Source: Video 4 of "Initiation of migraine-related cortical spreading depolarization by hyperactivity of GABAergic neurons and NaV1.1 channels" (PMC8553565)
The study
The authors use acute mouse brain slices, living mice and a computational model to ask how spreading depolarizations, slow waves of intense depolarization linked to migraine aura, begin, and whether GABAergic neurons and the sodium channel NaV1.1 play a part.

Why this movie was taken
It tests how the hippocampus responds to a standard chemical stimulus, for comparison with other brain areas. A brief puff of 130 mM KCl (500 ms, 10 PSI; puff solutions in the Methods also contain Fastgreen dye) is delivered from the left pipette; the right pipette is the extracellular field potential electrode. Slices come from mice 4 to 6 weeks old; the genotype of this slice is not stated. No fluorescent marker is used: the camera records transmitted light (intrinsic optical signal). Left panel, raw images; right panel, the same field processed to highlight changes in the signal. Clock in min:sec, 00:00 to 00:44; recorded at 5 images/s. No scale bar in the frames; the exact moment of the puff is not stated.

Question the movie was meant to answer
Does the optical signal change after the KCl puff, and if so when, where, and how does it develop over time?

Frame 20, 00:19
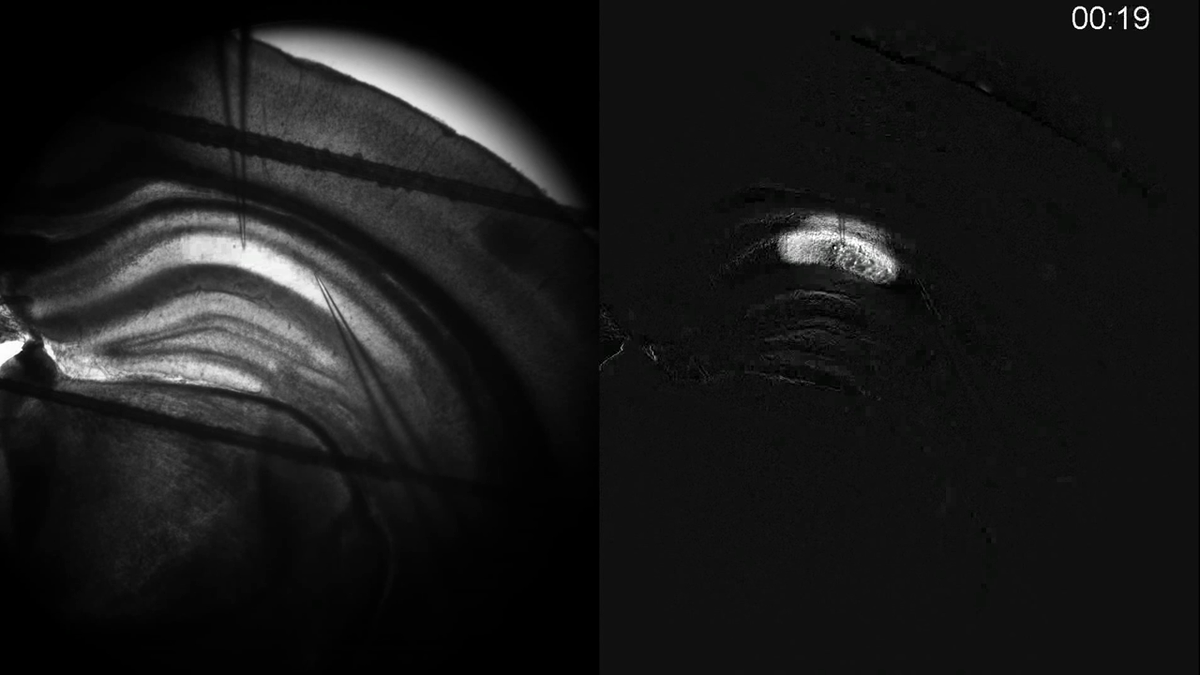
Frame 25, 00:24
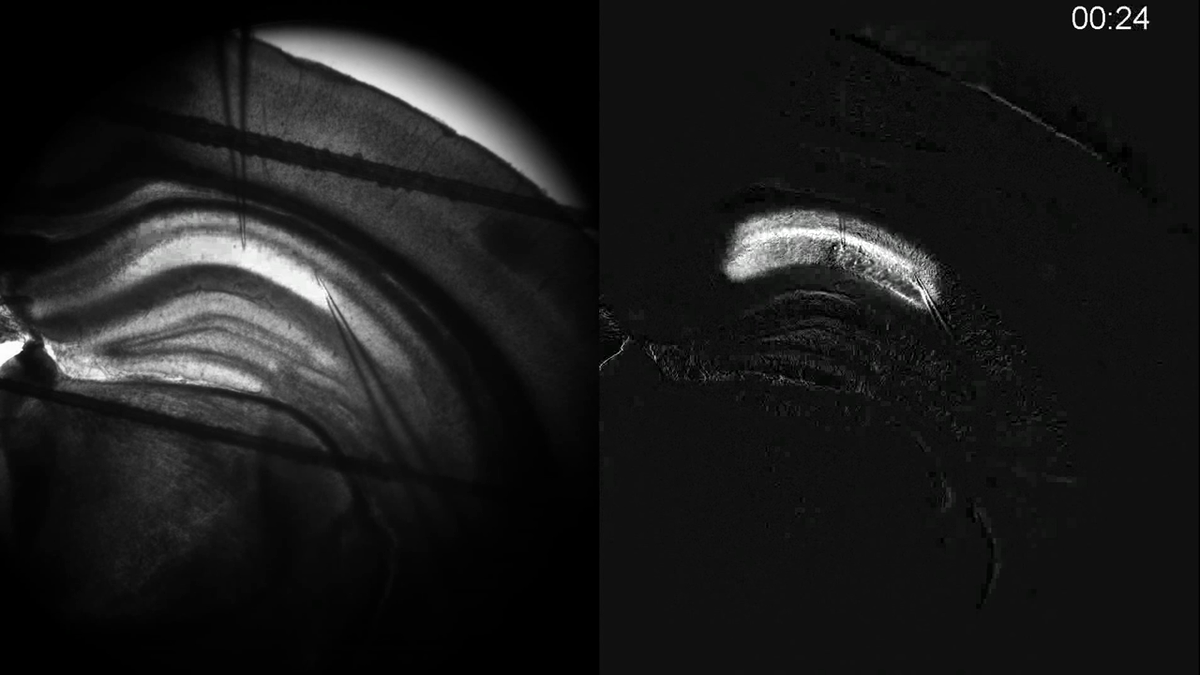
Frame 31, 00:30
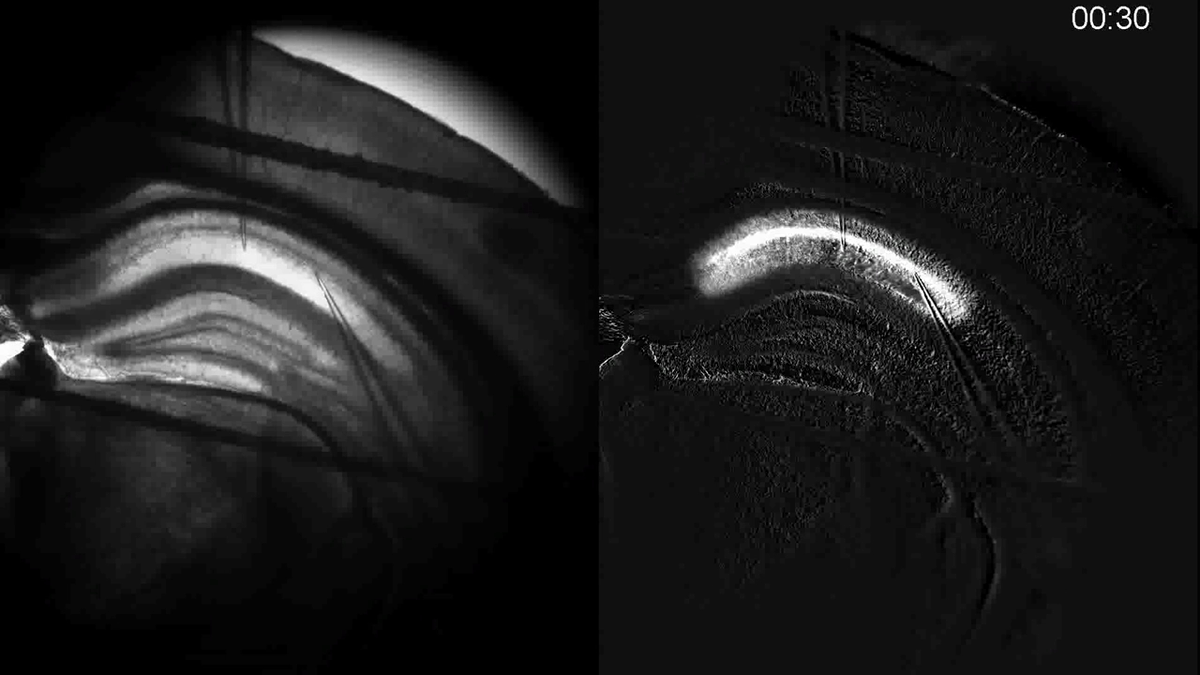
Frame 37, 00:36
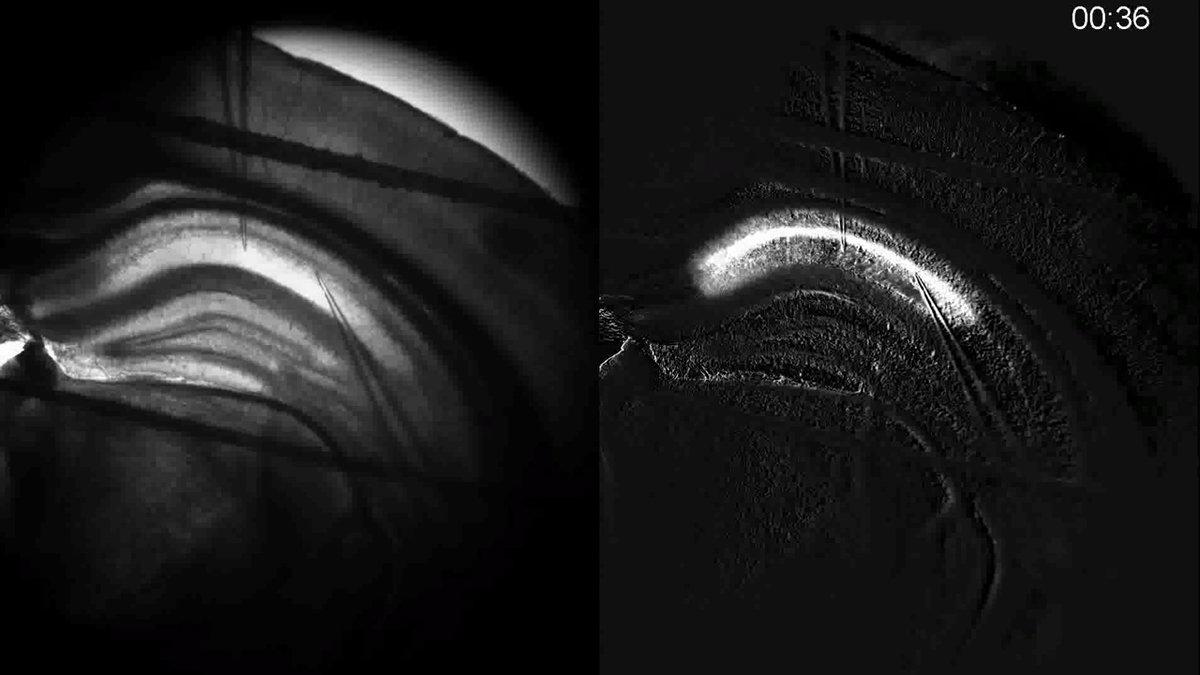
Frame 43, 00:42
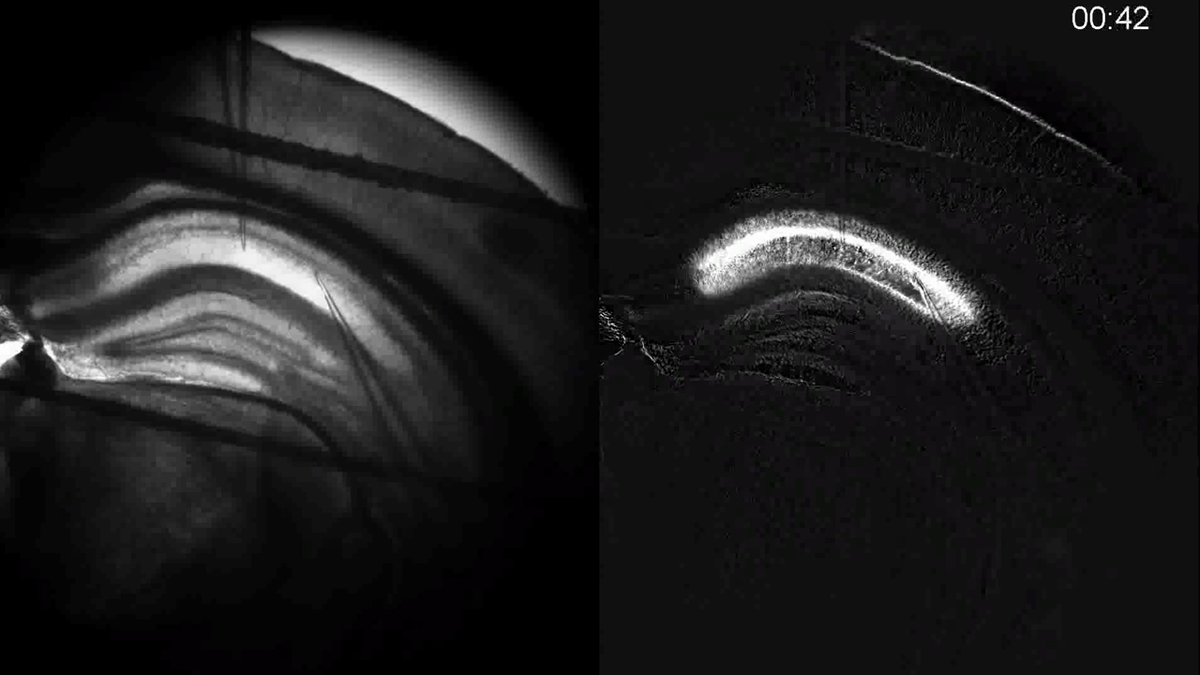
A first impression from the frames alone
Both fronts slow and stall inside CA1 at roughly similar distances from the puff. The frames show fronts running at a steady pace until about 00:25, then slowing. The midline front stops at about 00:30 and the outer one by about 00:35, and the zone is then held to 00:44. A fully self-regenerating wave is expected to continue until it meets non-permissive tissue. Two similar stopping distances suggest regeneration that fails with time or distance: K+ and glutamate release may fall below uptake by Na+/K+-ATPase and astrocytes, or the wave may partly depend on the initial K+ load. This would be a decaying wave in marginally excitable tissue rather than an all-or-none one. Dimmer illumination at the flanks is the main rival.

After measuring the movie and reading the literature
Hippocampal wave brakes and stops near CA1's ends
In one mouse brain slice, a wave set off by a potassium puff in hippocampal field CA1 ran both ways at steady speed, kept its strength until the last tenth of a millimetre, and stopped about 1.1 mm away on each side, near where CA1 should give way to its neighbouring fields.

The test that would decide the matter is missing: this is one wave in one slice with one puff site, no electrode beyond the stops and no CA2 stain. What follows is therefore firm on the event and tentative on its cause.

The event is real, in 2 of 2 fronts. Measured along the CA1 cell layer against local baseline, both fronts run steadily to about frame 26, then brake. The midline front is nearly at rest by frame 32 and the outer one by frame 36. The stops are about 165 px from the puff, roughly 1.1 mm on a scale bar borrowed from Figure 3. Tissue just beyond the outer stop is almost as bright as inside but changes by 3% against 78%. Braking starts before the encoder key frame at frame 31, and image shift is below one pixel.

The reading as a decaying wave is only partly supported. Compared at equal delay after arrival, the response keeps full strength for about 1 mm, then falls in the last 10-20 px; the midline edge also blurs while it brakes. That is more like a wave entering less permissive tissue than one running down from the puff, but a loss of excitability within CA1 would look similar.

Anatomy leans the same way. The paper's own atlas plate draws CA1 flanked by CA2 on both sides. The midline stop lies where the compact cell layer is lost and radiatum narrows. The outer stop lies about 0.3 mm before the visible texture change, a gap similar in proportion to lateral CA2 in the plate. Against this, no layer change is visible at the outer stop itself, the medial change is gradual and partly crossed at full speed, and the medial remainder is shorter than the plate's CA2. The plate is another slice. I put arrest at CA1's borders at 0.6, a range limit at 0.25, and an optically silent continuation at 0.15.

No other movie opened shows a hippocampal wave (0 of 4). The neocortical front runs on; the striatal one stops abruptly without comparable braking.

The paper shows this slice to +20 s only (Supplementary Figure S3D2), says KCl waves stayed within their structure, and reserves 'aborted' for stops under 800 um, 0/30 in control optogenetic waves. It does not describe this stall in what I read. Nearest known is PMC8663723, which shows hippocampal borders confining such waves and relays one earlier report of confinement to CA1 and one of spread into CA3. What remains new is the braking time course at both ends: a modest addition.

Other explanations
1. Decaying or range-limited wave inside CA1 (first reader's), about 0.25. For: similar distances; braking over 5-10 s on both sides; weaker, blurred last 10-20 px; outer layers look continuous. Against: full strength and steady speed over about 1 mm; the control rate of aborted neocortical waves (<800 um) in the paper is 0/30, though optogenetic and in another tissue. 2. Depolarization continues but is optically silent, about 0.15. For: the only electrode is inside the invaded zone. Against: braking precedes the edge, which signal loss alone does not predict. 3. Dim illumination: rejected laterally (baseline pyramidal 59 outside against 69 inside, radiatum 116 against 140, response 0.03 against 0.78), unlikely medially (45 against 56). 4. Encoder key frame, drift: rejected. 5. Pipette or thread as barrier: no thread crosses either stop; field pipette tip is about 70-80 px short of the outer stop.

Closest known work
Nearest opened: PMC8663723, optical imaging of SD in mouse hippocampal slices; respects the granule layer/hilus border, and 25% (3/12 slices) of dentate-bound waves stop partway. It relays Obeidat & Andrew 1998 (original not opened): focal high K near CA1-CA2 changed mainly adjacent CA1; and Buchheim et al. 2002 (not opened): KCl near CA1/CA2/CA3a spread into CA3 and dentate, the opposite outcome. Same: subfields and layers can confine SD. Left as new: the braking time course and the near-simultaneous stop at both ends of CA1. Other opened: PMC3838375 (31, KCl SD in CA1, rates), PMC3430631 (29, hypoxic SD optics), PMC4206427 (39) and PMC12540463 (38) (KCl SD in CA1, no stopping place in passages read), PMC10443601 (37, CA2 borders depend on the marker; anatomy only). Not opened: PMC9496012 (abstract, a check, regional SD susceptibility in amygdala).

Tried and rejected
Illumination falloff (correlation of baseline with dF/F inside the zone -0.08); encoder key frame; drift; saturation (s. radiatum near saturation, pyramidal band used). My first statement that stalled edges are never blunter than moving ones was wrong for the midline edge at frames 27-28 and is withdrawn. Equal distances as evidence for a fixed range: rejected, one puff site. Literature searches for CA2 resistance to SD found nothing direct.

